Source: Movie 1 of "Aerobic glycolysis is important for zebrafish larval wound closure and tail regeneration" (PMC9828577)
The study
The authors cut the tail fin fold or the tail of zebrafish at 2 days post fertilisation, follow lactate with a genetically encoded sensor, and use chemical inhibitors of glycolysis, lactate dehydrogenase or mitochondrial respiration to test what metabolism does in wound healing and regrowth.

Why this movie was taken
It is the untreated control for movies of drug-treated fins. The fin fold was cut with a scalpel just distal to the tip of the notochord, a cut meant to remove only fin fold tissue. Embryos for such imaging were anaesthetised with tricaine and mounted in low-melting agarose, cleared from around the fin. The view is transmitted light, with no fluorescent marker; dark patches are pigment. Single panel, cut edge on the right. One still was taken every 2 s for 12 min (360 stills, rendered as a 9 s movie). The delay between cutting and the first frame, the exact fish line and the scale are not given; no clock or scale bar is visible.

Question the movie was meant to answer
What, if anything, happens to the cut edge and the shape of the fin fold in the minutes after amputation without any drug, and at what rate?

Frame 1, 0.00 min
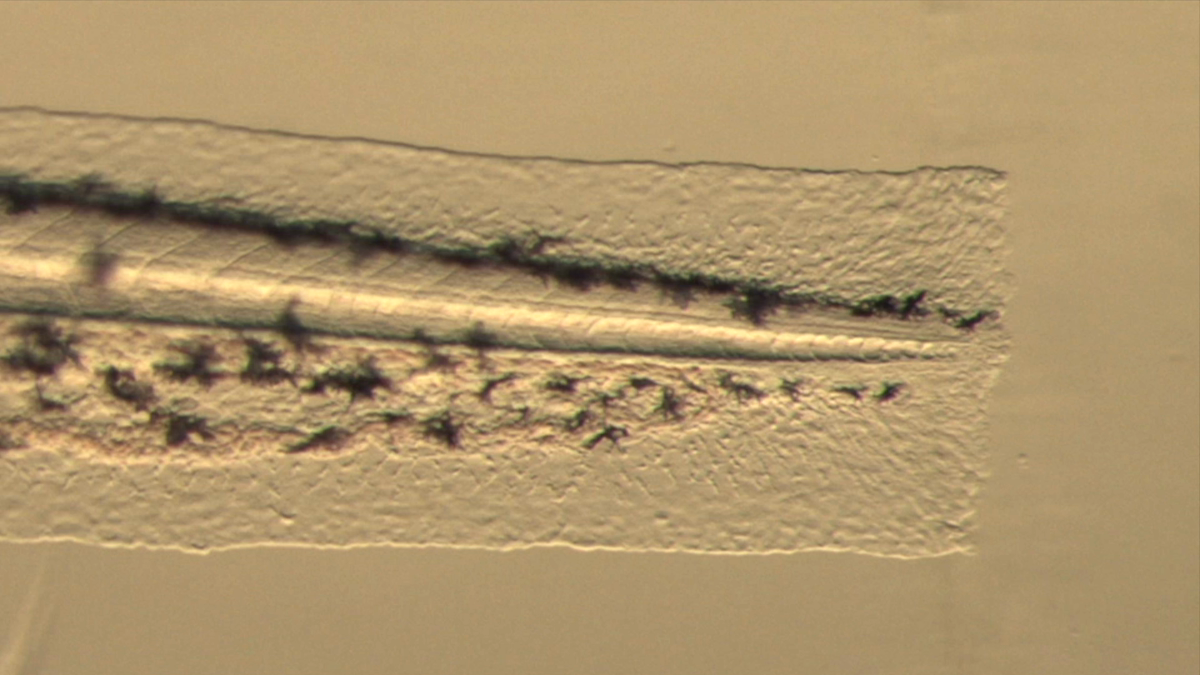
The tail of this 2-day zebrafish carries a thin median fin fold, in which two epidermal sheets, each an outer periderm over basal cells, lie back to back around a narrow, collagen-stiffened core. The notochord, a rod of pressurised vacuolated cells, tapers to its tip just short of the cut, which fits a wound meant to spare it. Segmented muscle flanks it, with oblique boundaries still visible. Melanophores form a dorsal stripe and scattered ventral patches, the latter around the region of the caudal vessels and blood-forming tissue.

Intact epidermis separates body fluid from the more dilute water outside. In other larval fin wounds, breaking that barrier triggers osmotic swelling, calcium and hydrogen peroxide signals, basal-cell migration and actomyosin contraction at the margin. This untreated control asks how far and how fast the fin changes shape before metabolic inhibitors are tested.

At this point the wound is open and little remodelled: the fold keeps nearly its full dorsoventral height up to the cut, with sharp corners and a fairly straight, slightly ragged margin. Fine ridges crowd the epidermis near the edge, possibly early tension or cell distortion, but one still cannot separate that from normal texture. Because the delay after cutting is unknown, the earliest responses may already have begun.

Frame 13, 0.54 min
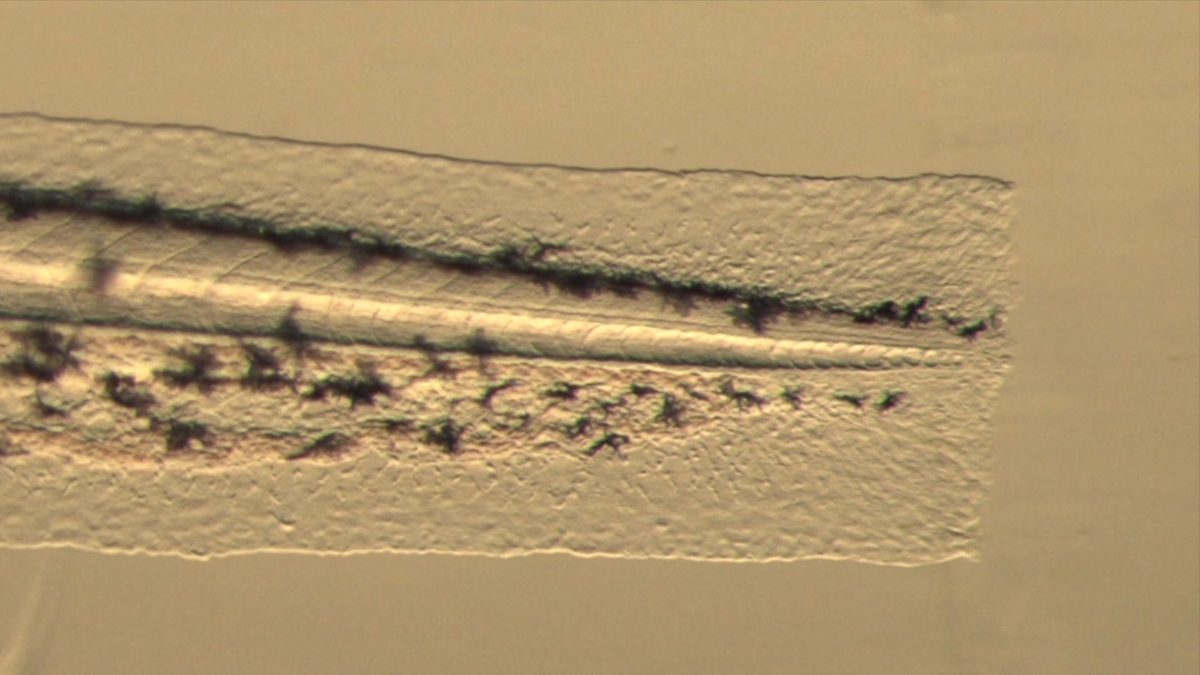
Over this first half minute, the wounded fold has barely contracted. Its dorsoventral height at the cut falls by only about 1%, while the fold further forward keeps its height; both corners remain sharp, and the margin is still broad and nearly straight. The notochord, melanophores and both fin margins shift ventrally together, mostly in the second half of the interval. That is movement of the whole tail in its mount, not wound closure.

The two corners, the dorsal one most clearly, also extend very slightly distally relative to the notochord tip. Slight relaxation or unfolding of the cut epidermis could do this, as could the first weak tension along the margin or a small tilt of the tail, so I would not yet call it a wound response. Epidermal ridges near the cut persist without clear reorganisation. Calcium, redox or osmotic signalling may already be under way, but would be invisible here; any actomyosin tension at the margin has drawn the corners together only at the edge of what can be measured.

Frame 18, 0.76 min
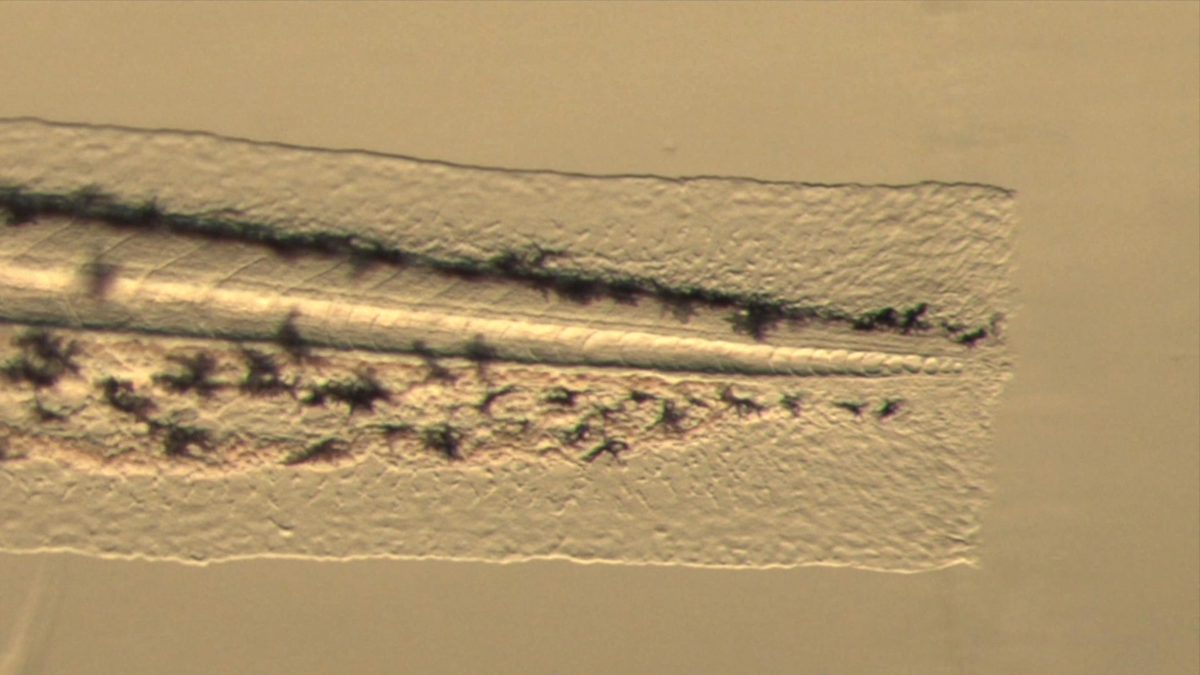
The wounded fold is still nearly holding its shape: over these 13 seconds it loses under 1% of its height at the cut, bringing the total to nearly 2%, and the margin stays broad and almost straight. The fold further forward keeps its height, which hints that the loss belongs to the wound, but it is too small to call contraction on its own. The notochord, melanophores and fin margins continue to drift ventrally together, slightly more near the tip than further forward. This fits a slow swing of the whole tail, probably settling in its mount or passive bending, rather than fin cells pulling on the wound.

The dorsal corner still creeps distally past the notochord tip, more slowly than before. The oblique epidermal ridges near the cut persist without visible reorganisation, and the melanophores keep their branched outlines. If an actomyosin band is assembling at the margin, its tension is still largely balanced by the resistance of the fold, probably including its collagen-stiffened core.

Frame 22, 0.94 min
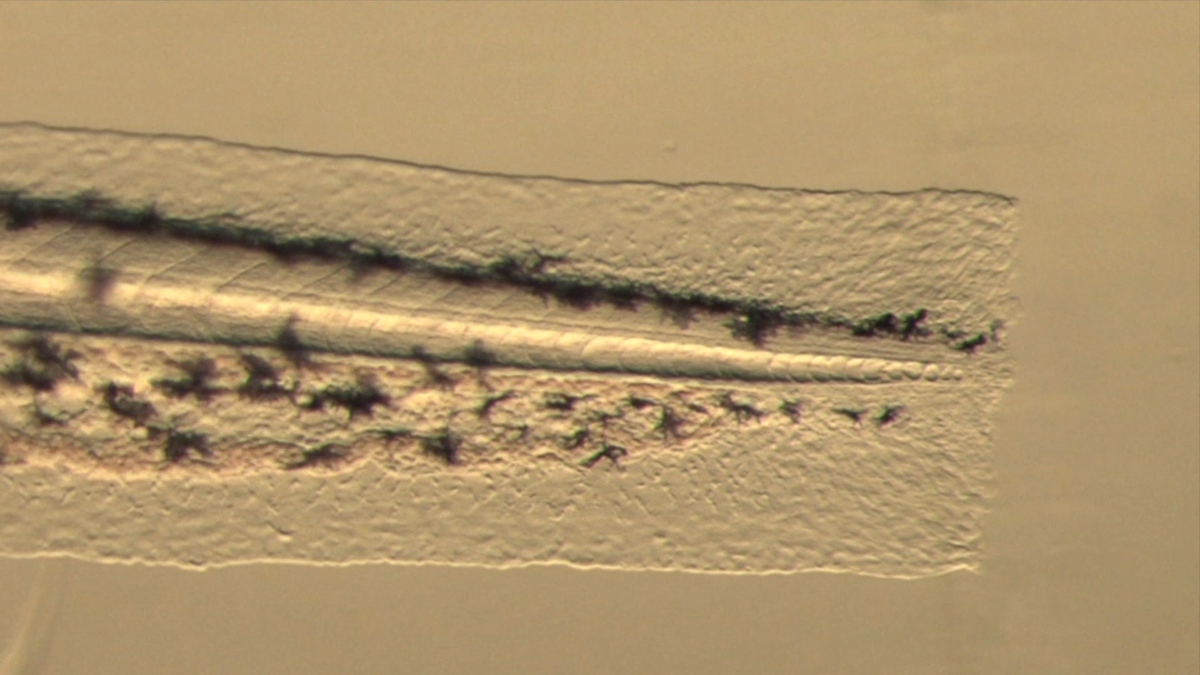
The wounded fold has contracted very little: in these 11 seconds its height at the cut changes within measurement error, both corners stay sharp, and the margin remains broad and nearly straight. The cut edge also keeps its distance from the notochord tip within error, so the fold is neither retracting toward the body nor spreading outward measurably in this interval.

The tail continues its slow ventral swing, with the tip moving somewhat further than the region further forward. Notochord, melanophores and both fin margins move together and nearly keep their spacing, which points to passive bending or settling in the mount. A muscle twitch is unlikely, since the drift is smooth and the oblique muscle boundaries show no obvious shortening.

Taken over nearly a minute, however, the cut has narrowed by about 2% while the fold further forward has kept its height. Closure therefore probably starts as a slow creep rather than after a true standstill. Any force building at the margin is still weak or poorly coordinated; osmotic or calcium signalling would not show here.

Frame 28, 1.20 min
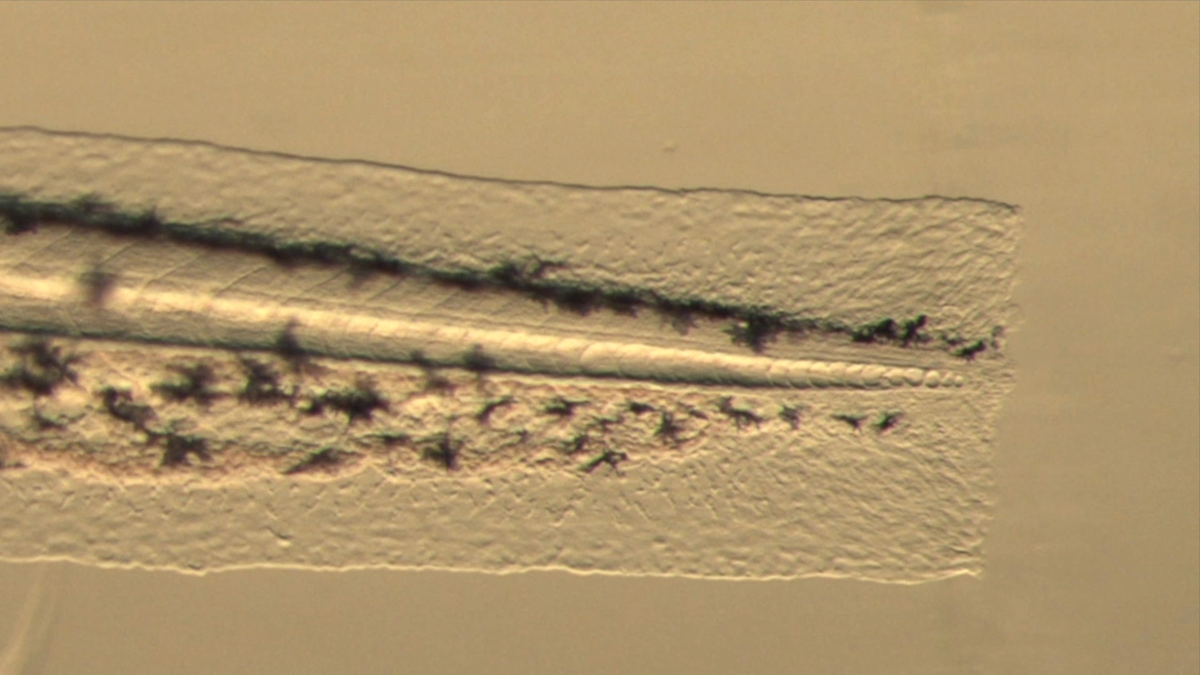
The wounded fold is still close to its starting shape, but the cut keeps narrowing slowly, losing roughly another 1% for a total near 3%. The loss is two-sided: as the tail swings ventrally, the dorsal corner comes slightly closer to the notochord from above and the ventral corner by a similar small amount from below. The fold further forward hardly changes.

Early tension along the cut, carried by epidermal actomyosin, could produce this by drawing both corners toward the midline. A slight tilt of the tail tip could still look much the same, so this is a trend to test, not yet clear contraction.

Both corners remain sharp. They creep distally by a small amount, while the notochord tip stays where it is along the body axis, so the epidermis at the cut is certainly not retracting. Melanophores hold their branched shapes and spacing, which argues against compression of the tail's core.

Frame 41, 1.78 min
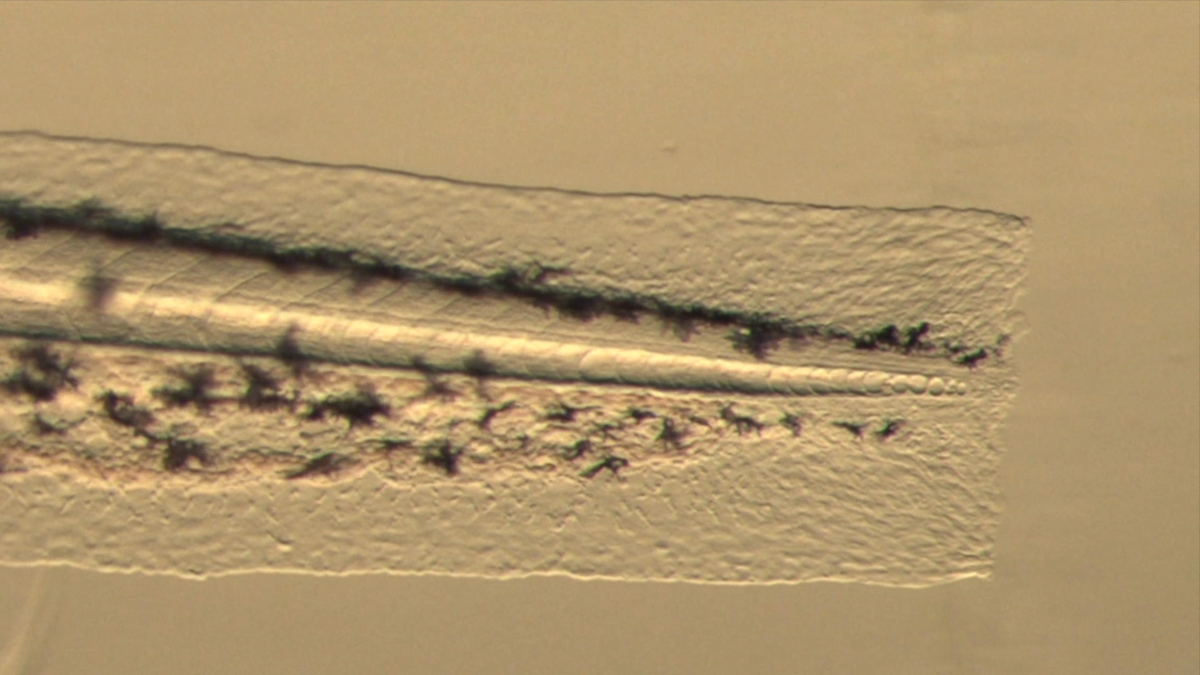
The wounded fold now begins to change shape visibly rather than simply swing with the tail. It narrows by about 2.5% at the cut, roughly twice as fast as before, and the margin shifts slightly distally, by more at both corners than at the notochord tip. Melanophores just forward of the cut barely move along the body axis, so the lengthening belongs mainly to the distal fold. It builds gradually, mostly in the later part of the interval.

The narrowing is again two-sided: relative to the notochord, the dorsal and ventral corners move inward by nearly equal amounts. In the swinging tail this appears as a dorsal corner that descends further than the notochord tip and a ventral corner that hardly descends.

Actomyosin tension along the margin could squeeze the fold dorsoventrally and push tissue distally; osmotic swelling or basal-cell movement might add to this. Tilt alone explains the combination less easily but is not excluded. The corners remain sharp and the wound broad, so any contraction is only starting.

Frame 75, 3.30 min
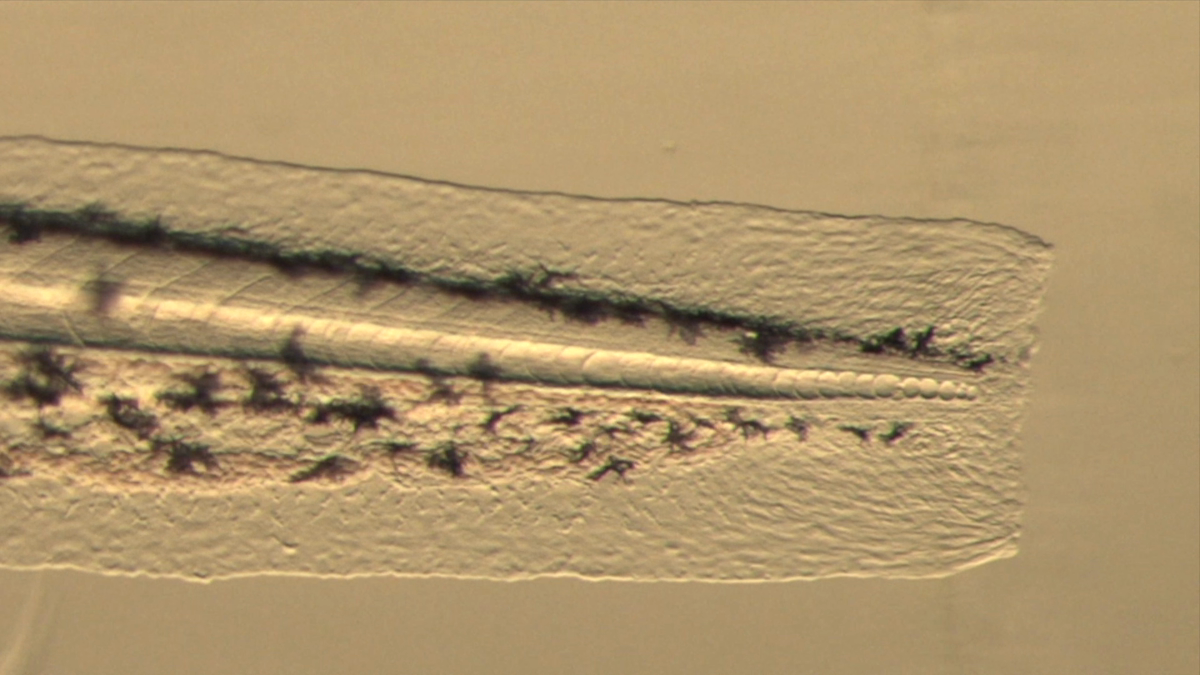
The fold is now clearly contracting at the wound. The corners converge from both sides, cutting height there by about 13% in 1.5 minutes, slowly at first and faster toward the end. The ventral corner now rises against the earlier ventral drift. Narrowing fades with distance: the fold loses only 3 to 4% less than half a cut-height forward, and about 1% a full cut-height forward. Whole-tail tilt therefore no longer explains it, which supports the earlier suspicion of early contraction.

The fin margins bend inward most sharply next to the cut, as if a purse string were tightening along it. Actomyosin in the wounded epidermis is the likely motor, though unseen here; in comparable cuts, actin and myosin gather at the wound edge within about 5 minutes and form a cable by 8 (PMC3527495). Curling of the corners out of the plane could exaggerate the narrowing.

The margin also keeps moving distally, again most at the corners. The ventral fold behind the cut slides distally past the neighbouring melanophores, while melanophores further forward hardly move, so the distal tail lengthens as it narrows. Squeezed tissue probably bulges outward, perhaps helped by osmotic swelling or basal-cell movement. Epidermal ridges now sweep toward the cut, consistent with anisotropic strain.

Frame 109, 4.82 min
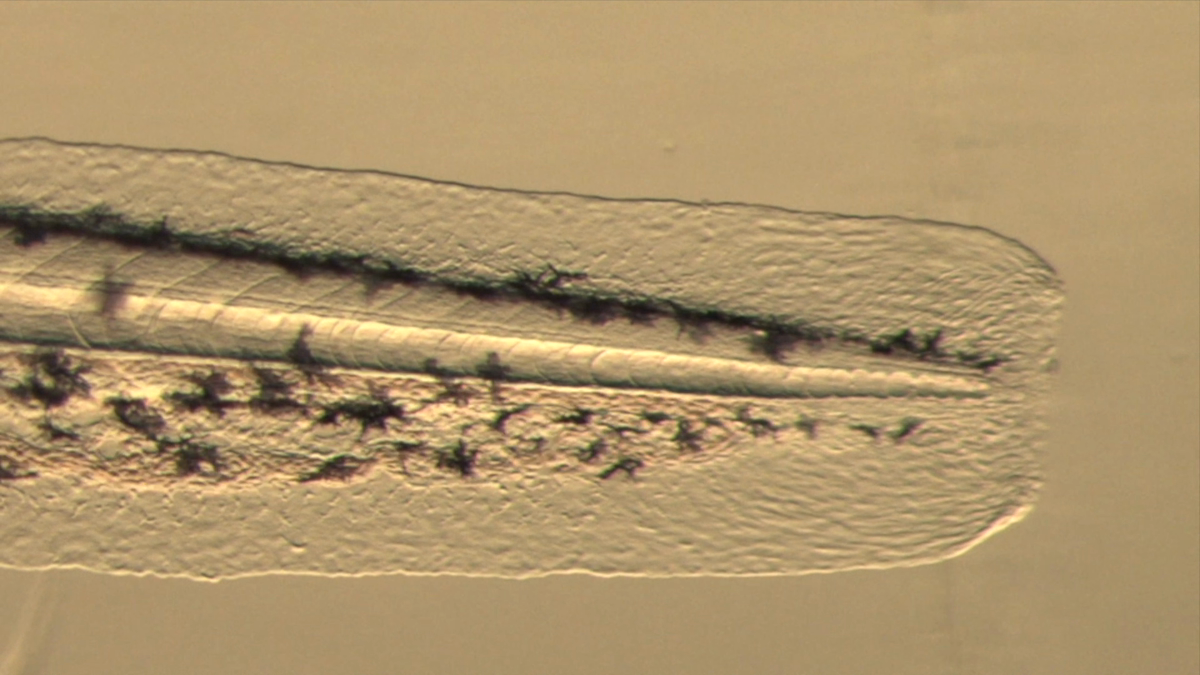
The wounded fold is now contracting at its fastest so far: the cut shortens by roughly a quarter in 1.5 minutes, steadily, at about 13% of its starting height per minute. Both corners still converge, bending more of the neighbouring fin margins inward and blunting, while fold height further forward changes little. This localised drawing-in strengthens the purse-string interpretation, probably driven by epidermal actomyosin, although coordinated shortening of cells behind the margin would look similar.

Outward movement has switched from the corners to the middle of the wound, turning the nearly straight edge convex. The gap between notochord tip and margin widens by roughly a sixth. Melanophores near the tip slide distally almost twice as far as those further forward, and those on either side of the notochord there draw slightly closer together. The tail core therefore seems to lengthen by just under 1% as it is squeezed, though the softening focus at the tip means that tilt in depth may contribute. Swelling or basal-cell movement could add to the bulge.

A small pigmented body next to the last dorsal melanophore is carried to the wound edge, probably a loose cell or fragment being shed. The wound is rounding, but epidermal sealing cannot be judged.

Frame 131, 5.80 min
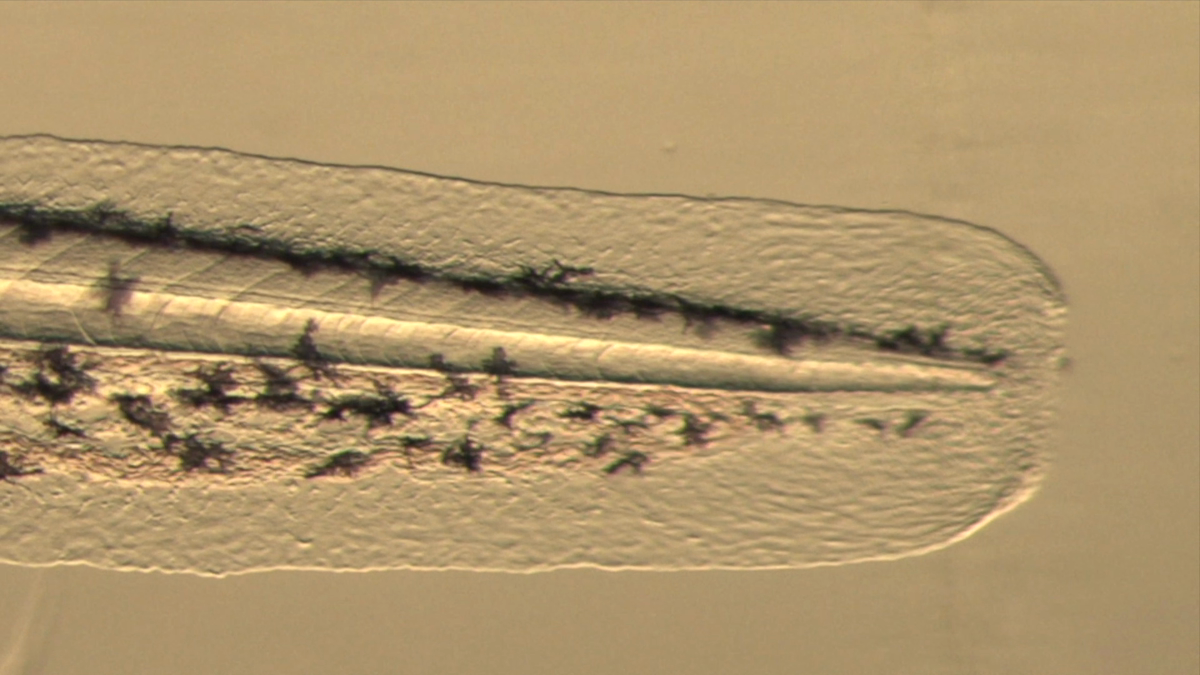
The fold keeps contracting but has begun to slow: the cut shortens by about another eighth in one minute, or roughly 9% of its starting height, compared with 13% per minute before. Both corners still converge relative to the notochord, the dorsal one more, and round off further into the neighbouring fin margins. Fold height further forward changes by less than 1%, so shortening remains confined to the wound region. Closure sustained from both sides over minutes fits epidermal actomyosin tension better than a single elastic recoil, although the motor remains unseen. The slowing suggests that the load on that motor is rising or that its pull is fading.

The outward bulge grows more slowly: the middle and ventral parts of the edge still advance a little, the dorsal part no longer does, and the end becomes rounder. Continued narrowing with less lengthening suggests that squeezed tissue now goes elsewhere, perhaps thickening or curling at the rim, which this view cannot resolve. The distal tail is also less sharply focused, so small shifts of the edge are uncertain.

Melanophores, notochord and fin margins drift dorsally and distally together, nearly keeping their spacing, so this is mostly whole-tail movement.

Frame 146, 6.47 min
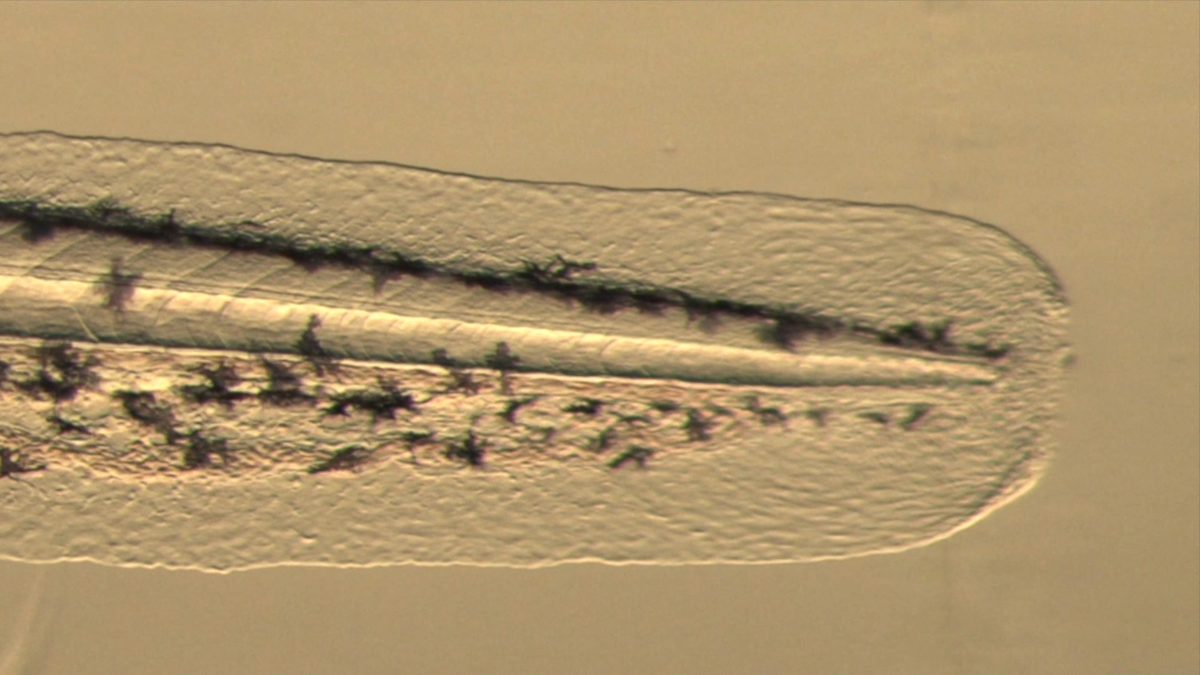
The contraction of the wounded fold continues to slow. In 40 seconds the cut shortens by about 6%, so the rate is about 5% of its starting height per minute, little more than half that of the preceding minute. What remains is two-sided: relative to the notochord tip, both rounded corners still edge inward, while fold height further forward stays nearly constant. The middle of the wound gains almost no distance from the notochord tip, so the outward bulge has now stalled.

The epidermal motor, presumably actomyosin, may be nearing balance with the resistance of the compressed fold and its collagen-stiffened core. Declining contractility would look the same, but a gradual slowdown over nearly two minutes makes a sudden stop, or a brief pause, less likely. A slightly clearer band runs just inside the ventral part of the rim, which would fit tissue thickening or curling there, though a small focus change could also enhance it.

Notochord, melanophores and fin margins still drift dorsally together, so most of the movement seen here is the whole tail shifting. The melanophores keep their branched shapes.

